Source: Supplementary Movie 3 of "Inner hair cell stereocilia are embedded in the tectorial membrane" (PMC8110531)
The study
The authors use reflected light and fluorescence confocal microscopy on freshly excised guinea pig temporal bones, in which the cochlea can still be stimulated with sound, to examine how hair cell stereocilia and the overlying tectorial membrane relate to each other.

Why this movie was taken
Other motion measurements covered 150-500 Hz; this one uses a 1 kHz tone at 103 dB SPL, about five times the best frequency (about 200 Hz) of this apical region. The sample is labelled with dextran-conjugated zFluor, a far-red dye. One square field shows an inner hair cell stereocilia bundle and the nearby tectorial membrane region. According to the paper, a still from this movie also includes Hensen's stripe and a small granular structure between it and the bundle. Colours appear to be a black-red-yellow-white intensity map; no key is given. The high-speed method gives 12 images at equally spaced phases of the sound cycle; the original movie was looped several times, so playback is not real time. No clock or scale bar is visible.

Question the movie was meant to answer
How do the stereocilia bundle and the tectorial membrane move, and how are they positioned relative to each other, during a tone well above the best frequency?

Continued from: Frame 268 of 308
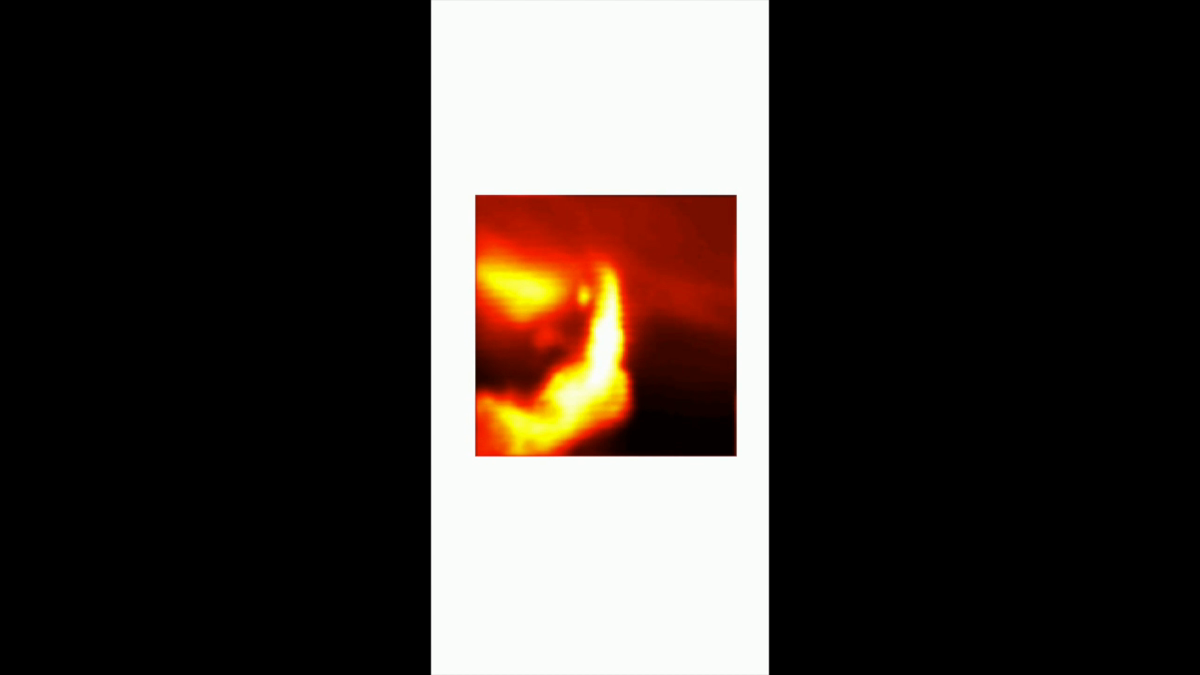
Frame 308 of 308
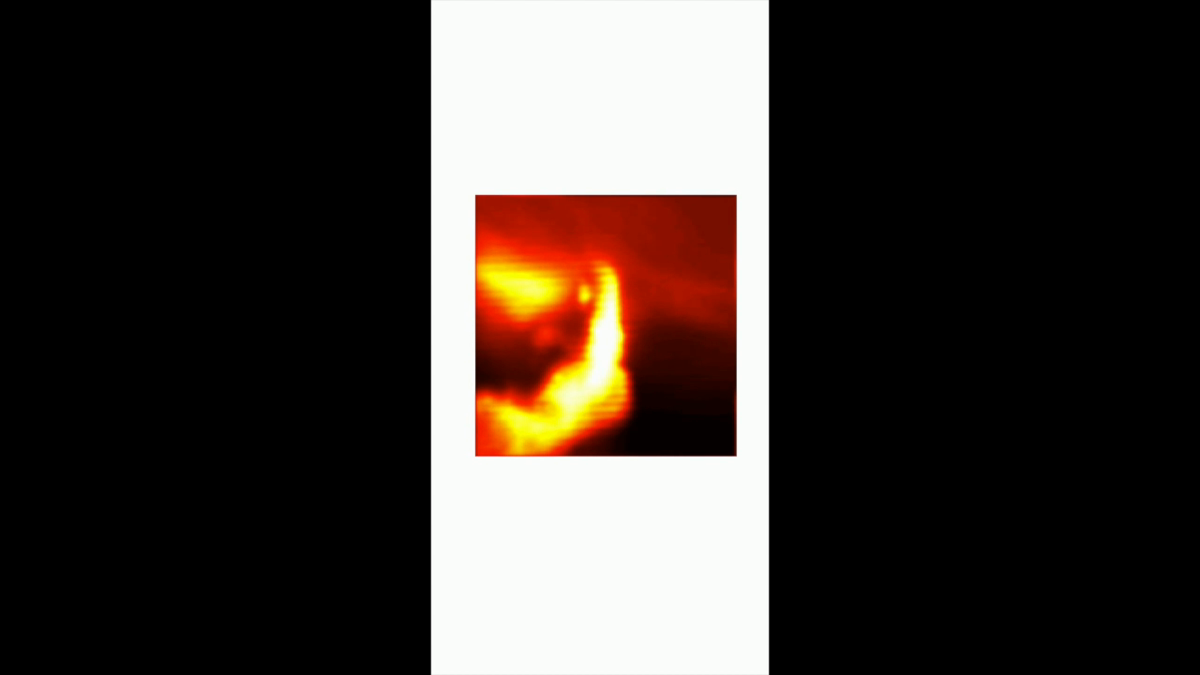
The inner hair cell bundle ends the recording near the midpoint of its swing, moving back from the membrane-side extreme toward the hair cell body. It lies slightly closer to the membrane side than it did in frame 1. Through the last cycles the bundle, cell surface, Hensen's stripe and granular structure shift back and forth nearly in step, and the serrations are again strong on all of them. The stereocilia do not visibly bend. The swing is small, as expected well above best frequency, although motion out of the image plane could also be missed.

What the movie also shows is where the bundle sits: its upper part lies within the tectorial membrane's diffuse signal, close to Hensen's stripe. This ridge on the membrane's underside has been proposed elsewhere to shape fluid flow past inner hair cell bundles. A bundle here could therefore be driven by fluid squeezed through a narrow space, by direct contact with the membrane, or by both. The position and shared motion make contact plausible, but they cannot show force passing from membrane to stereocilia.

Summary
An inner hair cell turns sound-driven deflection of its stereocilia into transmitter release. Its bundle stands below the tectorial membrane, which can push it directly or through fluid. The upper third to half of the bundle lies beside the membrane's diffuse dextran-zFluor signal, close to the granular structure and Hensen's stripe, throughout.

The bundle, its bright base (probably the hair cell's apical surface), Hensen's stripe, the granular structure and the membrane's lower border all oscillate nearly in step, once every 11 frames and 28 times in all. They reach the extreme toward the hair cell body around frames 2-3 of each loop and the membrane-side extreme around frame 8. The bundle travels about 2% of its visible length, mostly along its long axis, without an obvious pivot or bend. Small motion is expected well above best frequency, but no best-frequency or silent recording is shown here for comparison. The repeats replay one recorded cycle, apparently with one of the 12 phases left out, so they do not show endurance.

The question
Partly. The 1 kHz tone most likely drives this shared motion, in which bundle and tectorial membrane move together within roughly 15° of phase and no gap opens at the tip at any sampled phase. That supports close apposition, perhaps embedding, but blur could hide a gap.

Relative motion is less certain. Hensen's stripe seems to swing slightly farther than the bundle and base, and its distance from the bundle may change by about 2% of bundle length. Saturation, scan serrations or out-of-plane movement could cause this. Any bundle tilt is below about one degree, which could still gate channels. Moving together fits attachment or viscous coupling, so the movie does not prove force transfer.

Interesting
A second, fainter body lies below the granular structure, in the darker space beside the bundle. It stays compact and moves in step with its surroundings. It may be tethered by fine material from the membrane or cell, or carried by viscous fluid. Moderately sure it is held, unsure what it is. Immunolabelling for tectorial membrane proteins and electron microscopy could identify it.

The bundle is brightest along its lower shaft and dims toward the tip. Shorter stereocilia rows overlapping the tall row could explain this, as could more dye binding lower down; saturation and focus may contribute. Low confidence. A membrane dye or actin label in the same bundle would separate these.

The serrations on bundle, base and Hensen's stripe are strongest at the same phases, as the tissue passes mid-swing back toward the cell body, and have similar, regular spacing. They are probably a scan-line effect, perhaps modulated by tissue motion. Recording without sound, at several levels and with a rotated scan direction, then tracking tip and membrane phase separately, would test this and the small relative motion.

